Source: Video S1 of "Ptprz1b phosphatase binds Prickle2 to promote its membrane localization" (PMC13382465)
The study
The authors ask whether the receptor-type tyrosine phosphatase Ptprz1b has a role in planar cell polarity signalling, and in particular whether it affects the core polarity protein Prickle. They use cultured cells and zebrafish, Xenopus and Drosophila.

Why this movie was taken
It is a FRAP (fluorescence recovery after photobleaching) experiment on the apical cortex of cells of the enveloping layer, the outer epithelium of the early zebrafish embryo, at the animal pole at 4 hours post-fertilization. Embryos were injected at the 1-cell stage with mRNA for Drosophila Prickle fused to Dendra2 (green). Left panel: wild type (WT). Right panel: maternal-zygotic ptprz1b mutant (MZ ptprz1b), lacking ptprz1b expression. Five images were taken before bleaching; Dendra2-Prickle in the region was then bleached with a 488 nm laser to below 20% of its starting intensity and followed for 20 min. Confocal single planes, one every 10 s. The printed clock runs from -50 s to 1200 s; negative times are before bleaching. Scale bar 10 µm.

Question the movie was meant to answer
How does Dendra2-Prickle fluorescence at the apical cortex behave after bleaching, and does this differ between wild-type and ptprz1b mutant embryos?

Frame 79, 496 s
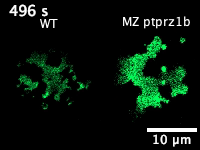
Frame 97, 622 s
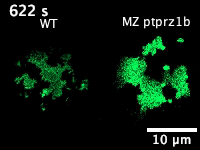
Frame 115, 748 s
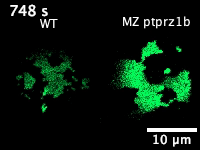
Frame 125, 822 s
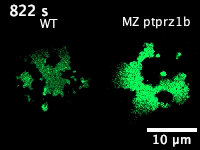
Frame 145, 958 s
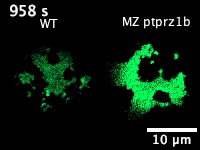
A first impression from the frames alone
Mutant Prickle domains neck, part, rejoin and round up, like a cohesive two-dimensional condensate. The frames show the neck between upper arm and left domain thinning, opening at about 540-622 s, rejoining as a strand by about 660-700 s and thickening into a broad band. The arm frays near 1043 s and then condenses into a dense lobe on a new neck by 1158-1200 s. Molecules were exchanging over the same minutes. Neck pinching, re-fusion and smoothing would fit an edge tension in a fluid, cohesive Prickle layer. That is inference: actomyosin pulling or local dips out of focus could also do this. Wild-type patches largely keep their arrangement, so genotype or local Prickle density might set this fluidity.

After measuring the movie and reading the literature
Polarity-protein patches briefly part and rejoin
In the one mutant fish cell filmed, one link between patches of the polarity protein Prickle thinned almost to nothing for about a minute and then refilled, but the movie cannot tell liquid-like behaviour from movement of the cell surface, and it shows no reliable difference in splitting from the normal cell.

The deciding tests for a liquid-like Prickle layer (a membrane or actin channel, z-stacks, half-patch bleaching, more cells) cannot be run on this file. What follows is one event in one mutant cell, beside one wild-type cell.

Seen. The link between the upper arm and the left domain dims from mostly 140-180 display units at 436-520 s to 30 at 605 s and is above 200 by 815-836 s, while both flanks stay bright. Its width goes from 1.6 um to zero to 2.2 um. It is below 60 units for about a minute and fully absent at one time point; a five-frame average keeps a dim thread. The second neck near 1158-1200 s is one brief dip, and the arm's counted area had halved before it, so 'condensing' is not shown.

Some rounding is real. The outline index falls from 8.4 to 7.7 after 440 s, and this survives clipping and brightness matching. One hole becomes rounder. But the index was 8.1 at 320-440 s and rose to 8.6 at 600-760 s, so smoothing is not steady.

Wild type. Its patches shift less, under 1 um in 18 of 18 tracks, against up to 2.9 um in the mutant. Splits and merges do not separate the cells: the order changes with threshold, and frozen images with noise can give up to four of each. Two cells that differ in patch size and brightness cannot test genotype.

Cause, untested. During refilling, 4 of 6 tracked objects move clearly the same way, including spots with no visible link to the arm (spot centroids agree). Edge tension within the layer does not predict that; movement of the cell surface or cortex does. The surface is a dome bearing patches imaged in one plane. Against this reading, the opening came with no common motion (0.15-0.68 um). I give surface deformation or flow about 50%, a fluid condensate 22%, focus or display alone 18%, and local turnover 10%. The low mobile fraction in Fig. 7E argues against rapid exchange with outside but does not measure mixing inside a patch.

The paper reports recovery only; Fig. 7C stills show the arm apart at 600 s and joined at 1200 s, without comment. Clustering of polarity proteins into puncta is known (PMC3094756). What is left is a single instance of patch necking and refilling, with no established mechanism.

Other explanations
(1) Fluid cohesive 2D condensate with edge tension, about 22%. For: neck opens and refills; hole rounds; outline smoothing survives brightness controls; opening without common motion. Against: detached objects co-move during refilling; counted arm area halves; smoothing is not steady over the movie; recovery is small (mutant mean about 0.2 of start, immobile fraction about 0.8-0.9; Fig. 7D,E), so most molecules do not exchange with outside in 20 min (this does not measure mixing inside a patch).
(2) Focus or display alone, about 18%. For: single plane, blurred left rim, black-clipped display, full parting at one time point, arm area lost. Against: flanks stay bright (213-250) while the gap deepens and refills over about 130 s; the upper gap edge is sharper than the rim.
(3) Local loss and re-addition of Prickle at the neck, about 10%. For: little motion during opening. Against: no direct evidence; not testable here.
(4) Genotype or Prickle density sets fluidity: not supported. One cell each; split/merge counts go either way with threshold and are within what noise can give. Dimming MZ to WT brightness (x0.45) leaves its counts at 2.2/2.1, 3.2/2.7, 5.0/4.5. The larger MZ displacement and boundary change (2.57 against 1.69 px over 252 s) are real in this pair but cannot be assigned to genotype.

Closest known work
Nearest opened: PMC3094756 (passages): core polarity proteins concentrate in junctional puncta in fly wing that persist for hours; cytoplasmic core proteins are needed to concentrate them; FRAP used. Left as new: one instance of necking and refilling of large non-junctional patches of overexpressed Prickle.
PMC13382465 (source, opened in passages): same cell, FRAP only; stills show the parting unremarked.
PMC5177602 (opened, passages): signalosome-like domains, phase transitions mentioned as analogy; no shape dynamics in passages read.
PMC4440771 (opened, passages): Prickle overexpression co-clusters core proteins in fly wing; no liquid behaviour in passages read.
Abstracts only: PMC11574253 (Dishevelled 3 phase separation); PMC7211019 (Par complex condensates); PMC11324514 (ZO-1 condensate wets apical interface); PMC5783953 (actomyosin flow and coalescence model).

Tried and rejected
First saddle measurement put the arm seed on the left domain in frames 85-88; redone with fixed areas. The bay background reading in a check included a bright spot and was not used. My idea that saturation explains the smoothing was tested and rejected. My first claim that WT splits and merges as often or more often was tested against a frozen-image noise control and withdrawn: counts are not reliable enough to compare. The pre-bleach image does not help decide: late outlines lie 90% (frame 79) to 71% (frame 178) inside the saturated pre-bleach footprint. Ten literature searches found no Prickle condensate paper.

